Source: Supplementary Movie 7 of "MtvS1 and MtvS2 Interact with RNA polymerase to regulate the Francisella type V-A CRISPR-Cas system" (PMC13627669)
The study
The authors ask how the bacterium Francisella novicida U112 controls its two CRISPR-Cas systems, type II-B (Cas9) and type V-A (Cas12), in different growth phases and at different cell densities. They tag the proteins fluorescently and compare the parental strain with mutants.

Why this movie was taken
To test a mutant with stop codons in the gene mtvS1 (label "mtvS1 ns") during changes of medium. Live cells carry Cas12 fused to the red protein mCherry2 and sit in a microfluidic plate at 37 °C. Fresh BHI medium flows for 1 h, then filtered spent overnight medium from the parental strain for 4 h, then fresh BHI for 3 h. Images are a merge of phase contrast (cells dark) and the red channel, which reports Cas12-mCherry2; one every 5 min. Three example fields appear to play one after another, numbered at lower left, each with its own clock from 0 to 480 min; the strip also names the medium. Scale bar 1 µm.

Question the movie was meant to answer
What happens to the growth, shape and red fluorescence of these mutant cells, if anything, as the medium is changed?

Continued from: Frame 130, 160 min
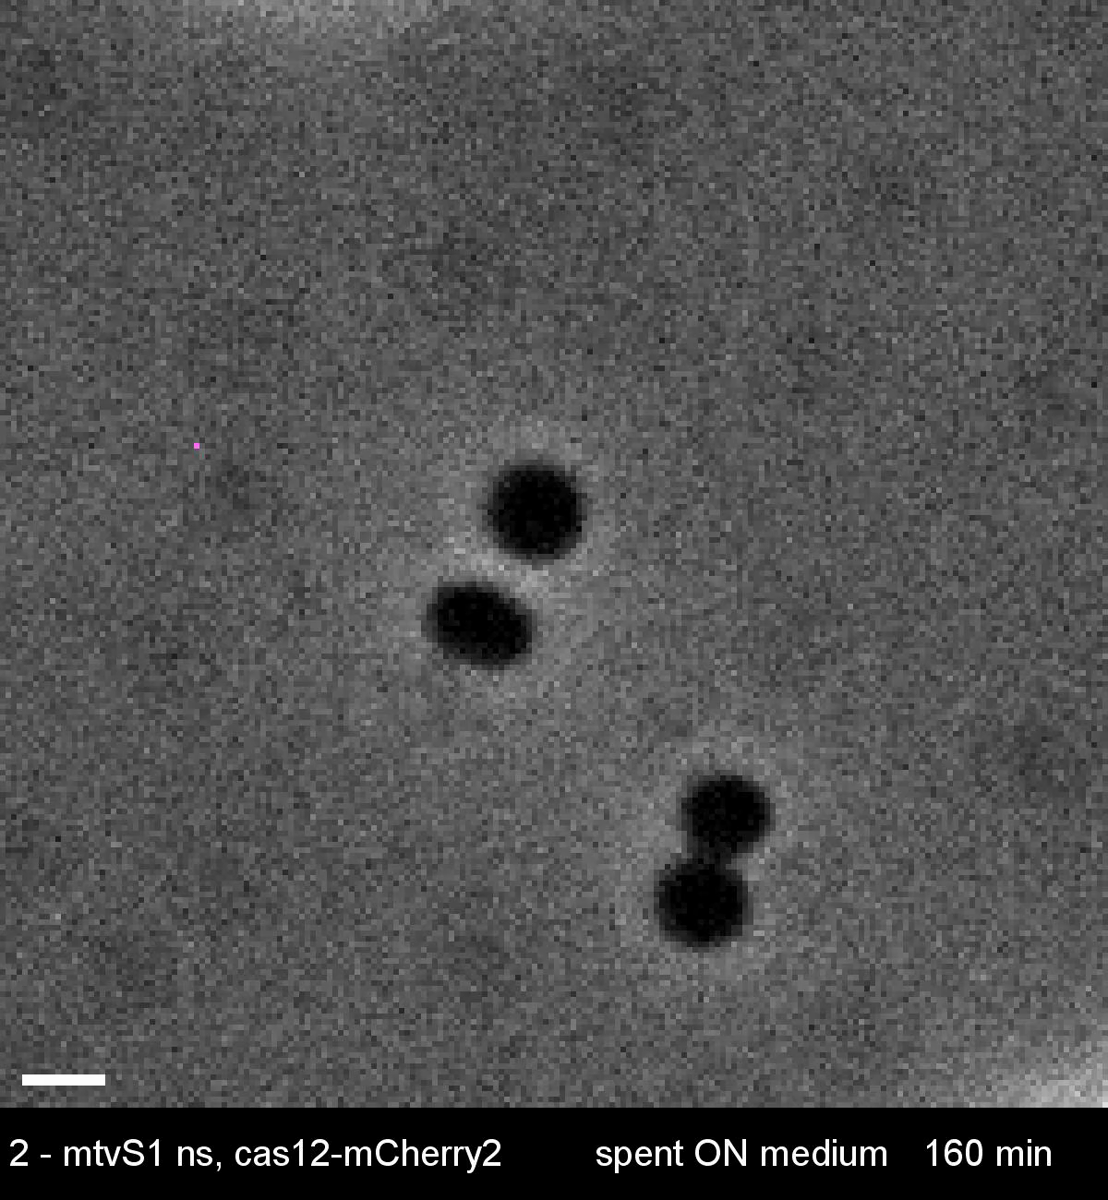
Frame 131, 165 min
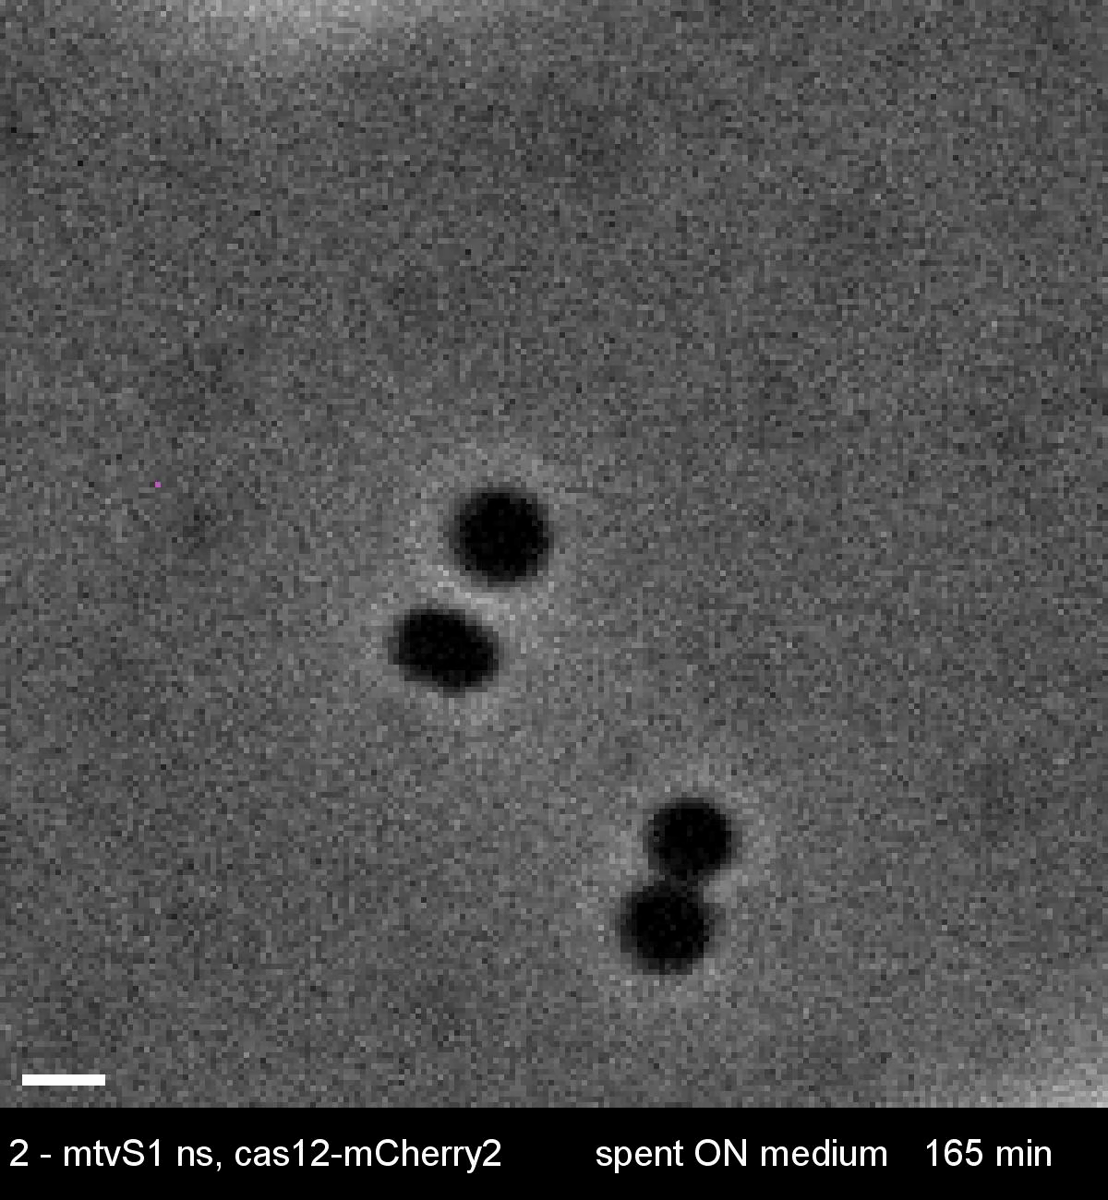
The mutant cells stay arrested 105 min into spent medium: over these five minutes none divides, elongates, lyses or rounds measurably. The upper sphere remains about 1.2 µm across, and its sister is still an oval of about 1.3 by 1 µm. The lower pair keep their diameters, their contact and the cleft between them. All four shift together with their spacing unchanged, so this is stage or image drift, not swimming.

The persistent oval does not mean that its shape is fixed, because the ovals in the first field looked just as static at this clock time yet kept rounding until 290 min. Wall remodelling is probably too slow to see in one interval. The lower pair's lasting contact could be a remaining wall link or simple adhesion.

Cas12-mCherry2 is still undetectable in all four cells, matching the first field at the same stage.

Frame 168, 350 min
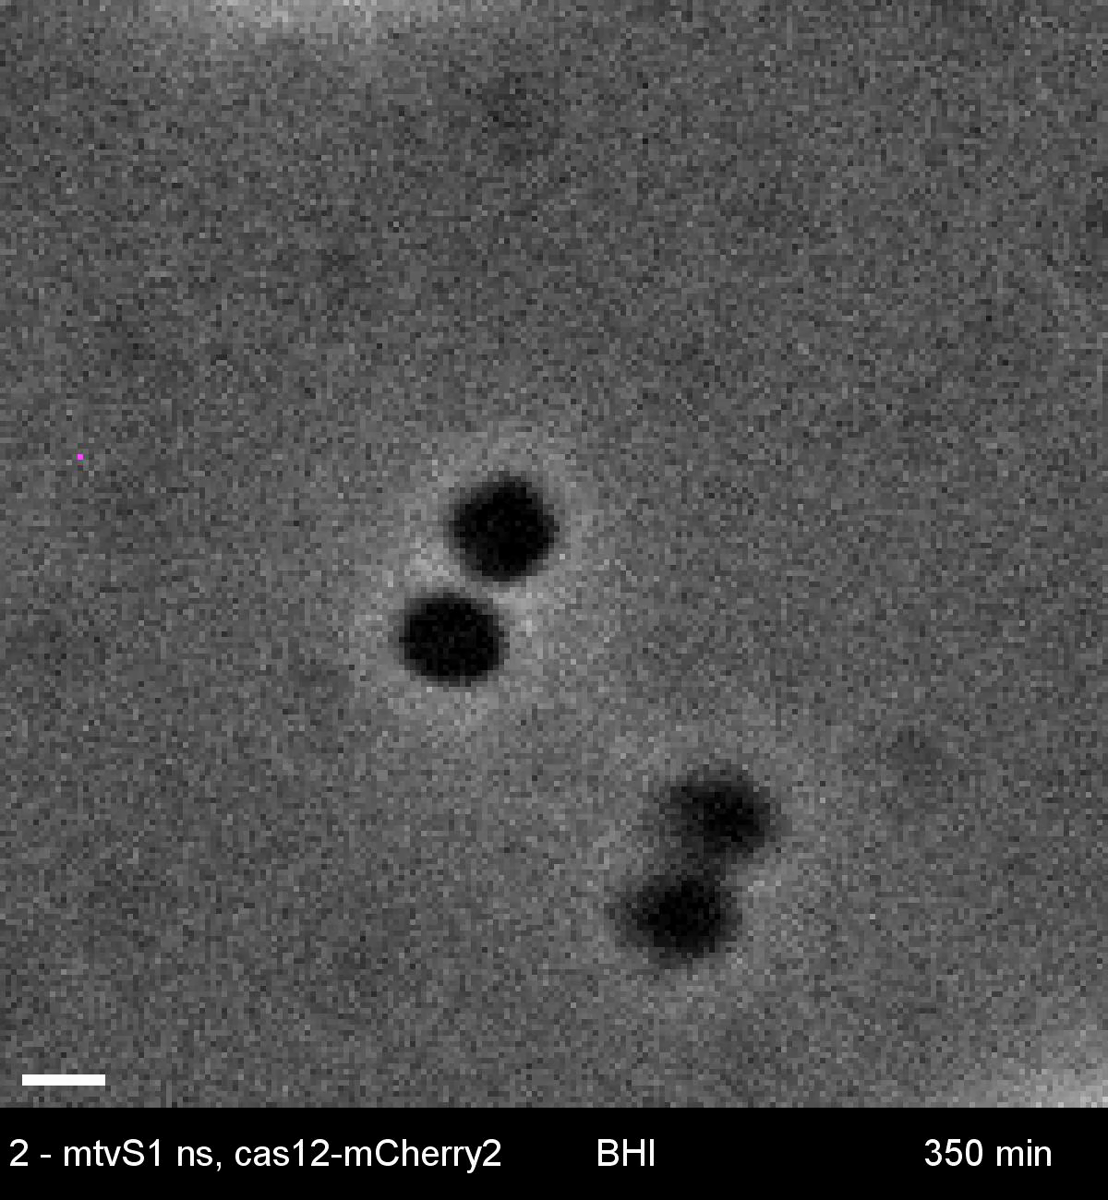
The mutant cells stay arrested but not frozen in spent medium, and begin to reshape once fresh BHI returns. The oval sister of the upper sphere rounds gradually, reaching a sphere about 1.1 µm across by 225–255 min, so slow rounding recurs in this field without visible division or lysis.

About 20 min into fresh BHI, the upper sphere becomes slightly angular; by 350 min it has flattened sides and a blunt corner, while its sister has stretched to about 1.3 by 1.1 µm. Wall growth has probably restarted unevenly, breaking the spheres' symmetry, but no furrow is clear. The first field was further along at this time, with one cell already three-lobed.

The lower cells are harder to judge: one blurs from 195 min and its partner by 350 min. They have probably lifted or tilted out of focus, since lysis should leave pale ghosts and their cores stay dark.

Cas12-mCherry2 remains undetectable, so this field also completes four hours in spent medium without visible accumulation.

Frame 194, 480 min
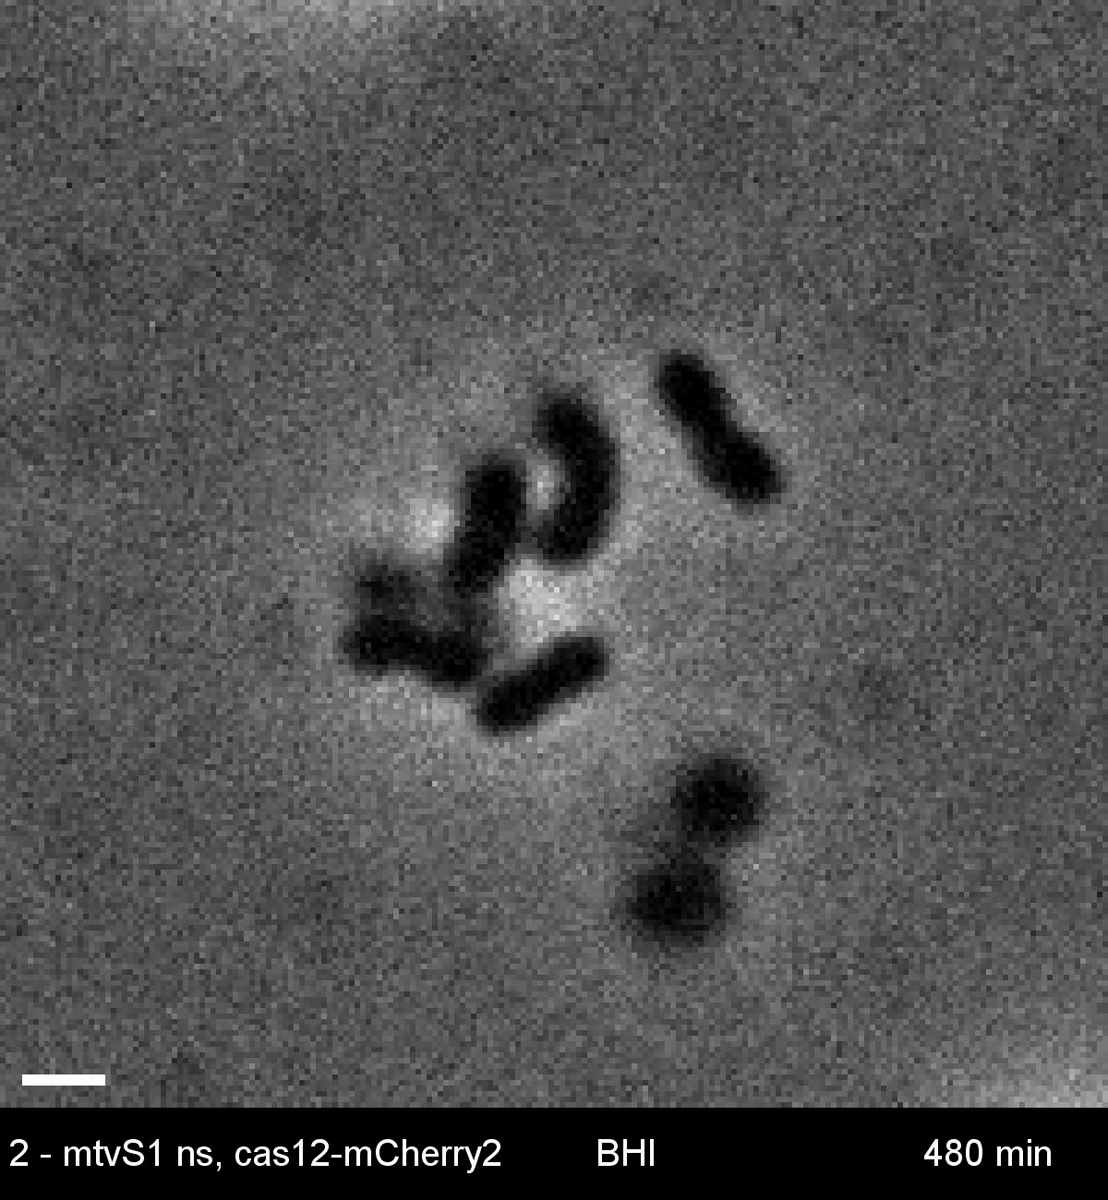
The upper two mutant cells regain rod growth and division, repeating the first field's uneven recovery. After slow reshaping to 370 min, change accelerates: by 395 min the upper sphere is a waisted body about 1.6 µm long and its sister a thick bent rod, so growth has found an axis. By 435 min the waisted cell is two ovals and its sister's lineage is several short cells. Their progeny then narrow to about 0.6–0.7 µm, probably as directed sidewall synthesis takes over. Between 460 and 480 min the outermost rod lengthens from about 1.6 to 2.1 µm and gains a waist. Overlap on the left prevents a reliable count.

The lower pair stay round, about 1.1–1.2 µm across, without visible growth or division after 180 min in BHI. They may be dormant or damaged, though blur could hide growth along the viewing axis.

Cas12-mCherry2 remains undetectable throughout, so this second field also shows no visible accumulation without functional *mtvS1*.

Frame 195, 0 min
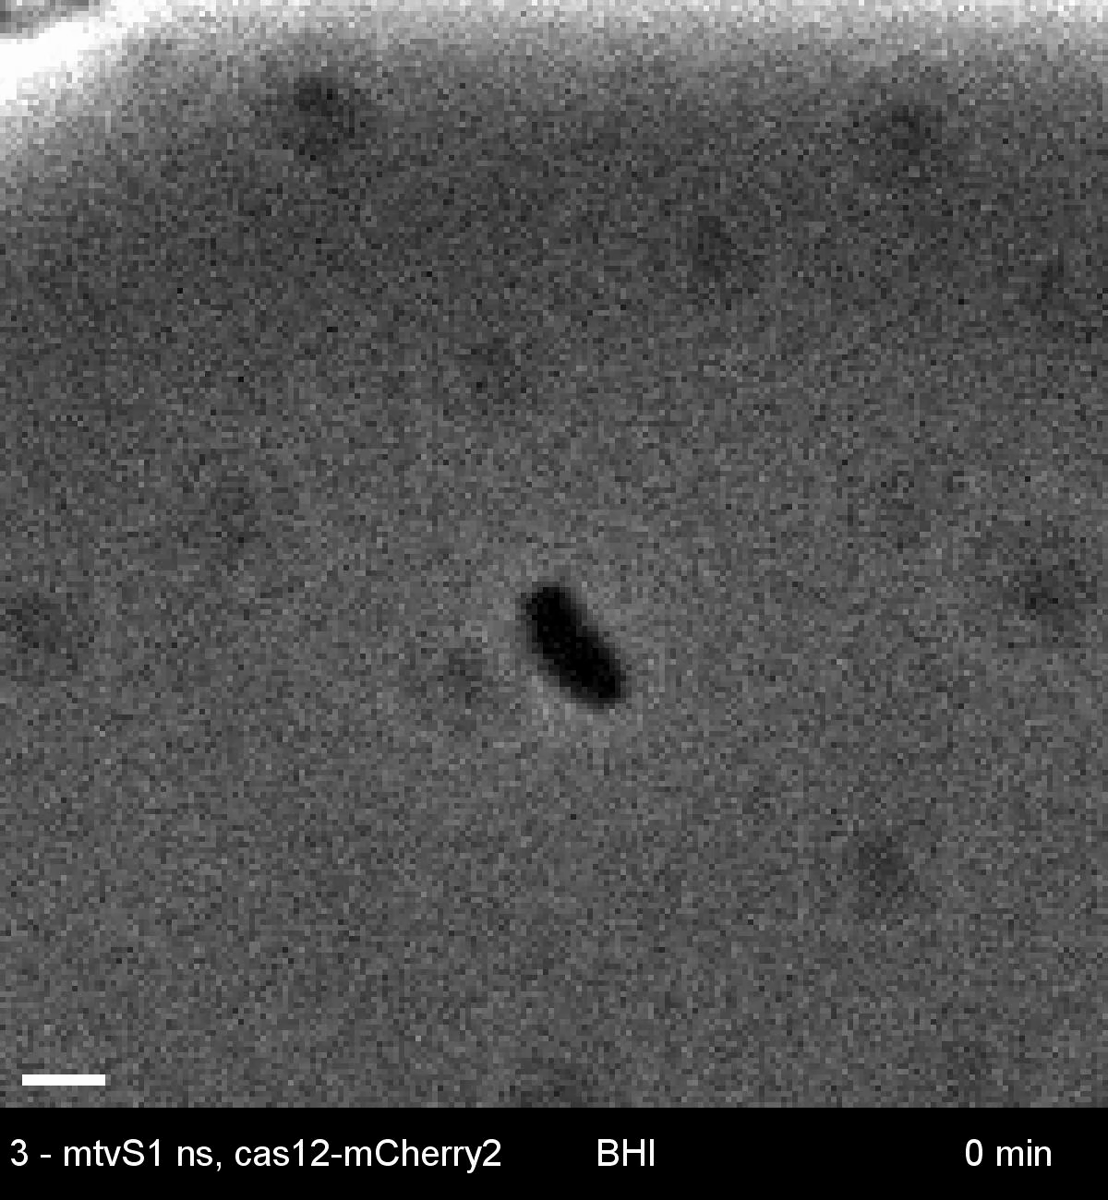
The movie starts over with a third field, so this is a new *mtvS1* mutant cell at the start of fresh BHI and not a product of the recovery just seen. It gives a third independent test of the arrest, rounding and uneven recovery seen in the first two fields.

A single dense, intact rod lies alone, about 1.7 µm long and 0.75 µm wide, slightly bent with rounded poles. That matches the shorter founders in the other fields. It shows no waist, so it is probably not close to dividing, although one frame cannot show growth. With only one founder, lineages should be easier to follow. The faint blurred spots around it could be cells out of focus or debris, so later arrivals need not be its progeny.

Cas12-mCherry2 is undetectable in this rod too, so all three fields begin with Cas12 low or below detection.

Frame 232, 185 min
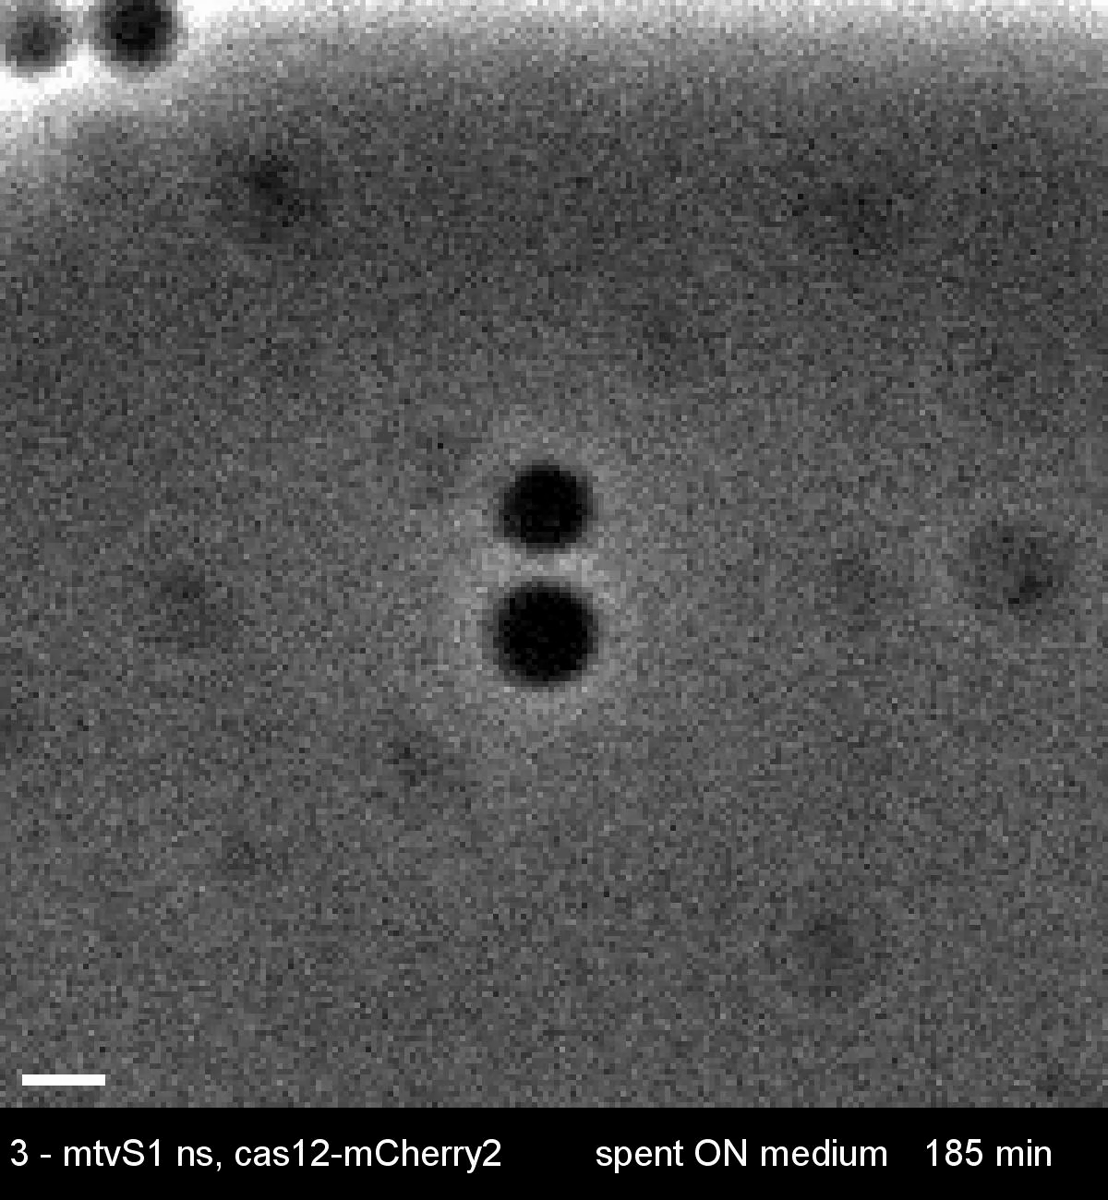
The third field repeats the mutant's response: the lone founder grows and divides around the end of fresh BHI, then its daughters arrest as round cells in spent medium. The rod is about 2 µm long by 30 min and a kinked, two-lobed body of about 2.4 µm at 60 min, with one lobe tipped out of focus. At 65 min two separate, almost spherical cells sit in its place, almost certainly sisters. Separation and rounding therefore finish within five minutes of the medium change. Division had probably passed its point of no return, unlike the first field's waisted cell, and rounding may have helped snap the last link.

The smaller sister stays a sphere of about 1 µm. The larger looks oval from about 75 to 105 min, up to about 1.27 by 0.98 µm, and is round again by about 145 min. It may have been a short oval seen partly end-on that tipped over and then finished rounding. It reaches about 1.17 µm by 185 min, with no visible division or lysis. Two cells at the field corner also change from rod-like to round after 60 min, so the response is not confined to this lineage.

Cas12-mCherry2 remains undetectable after 125 min in spent medium.

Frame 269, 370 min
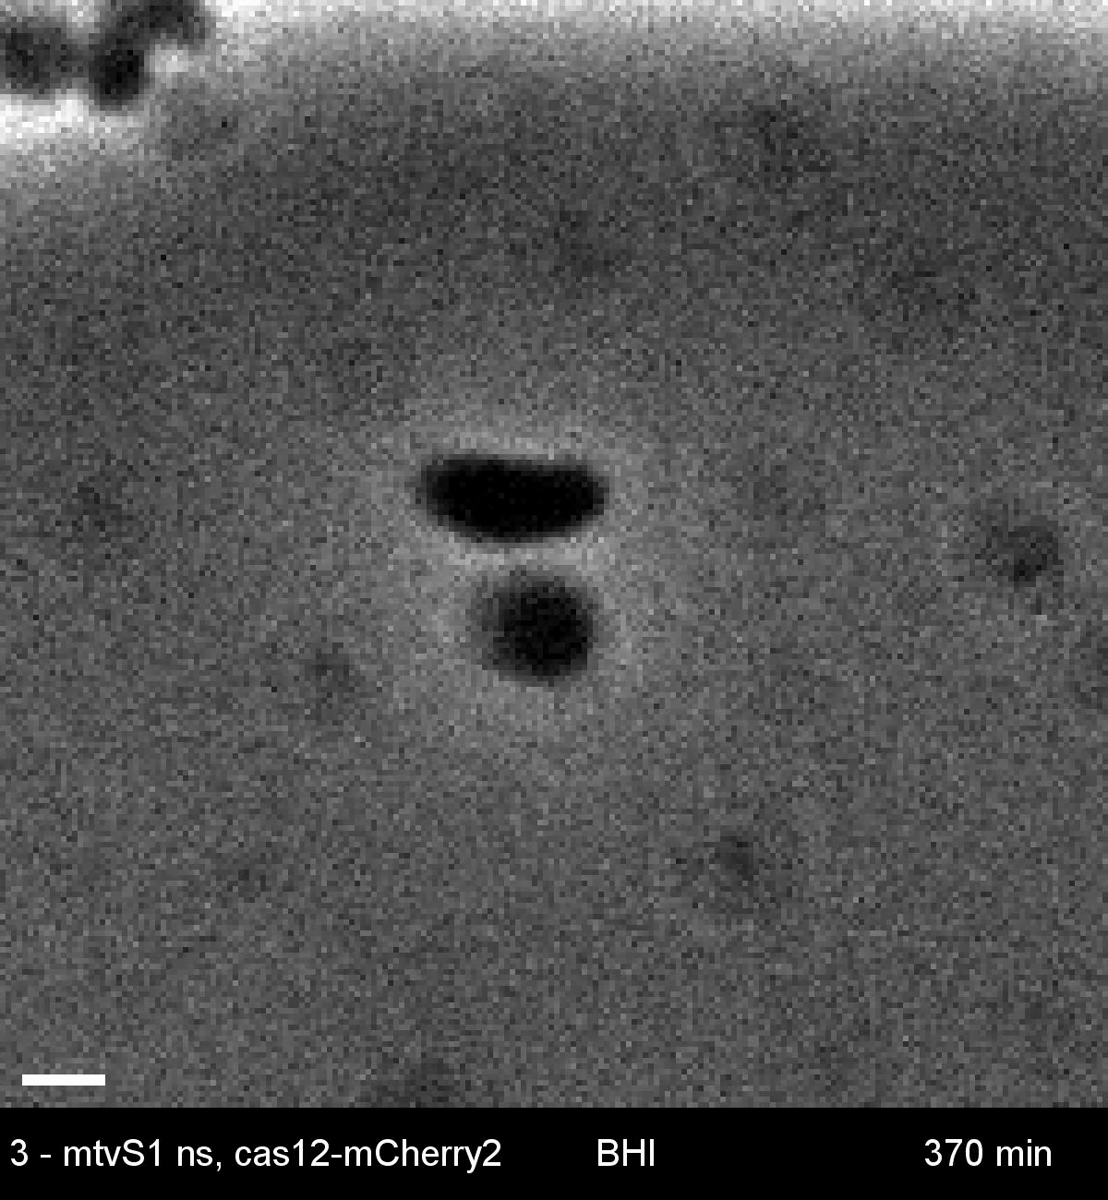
The mutant cells stay arrested as spheres to the end of spent medium, then one sister rebuilds a rod axis once fresh BHI returns. Both remain round and unlysed through 280 min, but they are not quite static: the larger widens from about 1.17 to 1.25 µm by 265 min while still sharp, and the smaller from about 1.0 to 1.07 µm, so slow swelling probably continues without division.

In fresh BHI the smaller sister is barely oval at 310 min, about 1.5 µm long by 340 min and 2.2 µm by 370 min, while narrowing slightly to about 0.9–1 µm. Its estimated volume rises about 1.5- to 2-fold, so this is growth, not just reshaping. It probably concentrates wall synthesis along a sidewall. The new axis lies across the line between the sisters, so the old division axis may not be remembered, unless the sphere had turned. One side is indented, but no furrow is clear.

The larger sister stays round, about 1.2 µm across, with a blurred edge since about 280 min; tilt or growth along the viewing axis could hide recovery. The corner cells become clefted and narrower by 370 min.

Cas12-mCherry2 remains undetectable, so all three fields complete spent medium without visible accumulation.

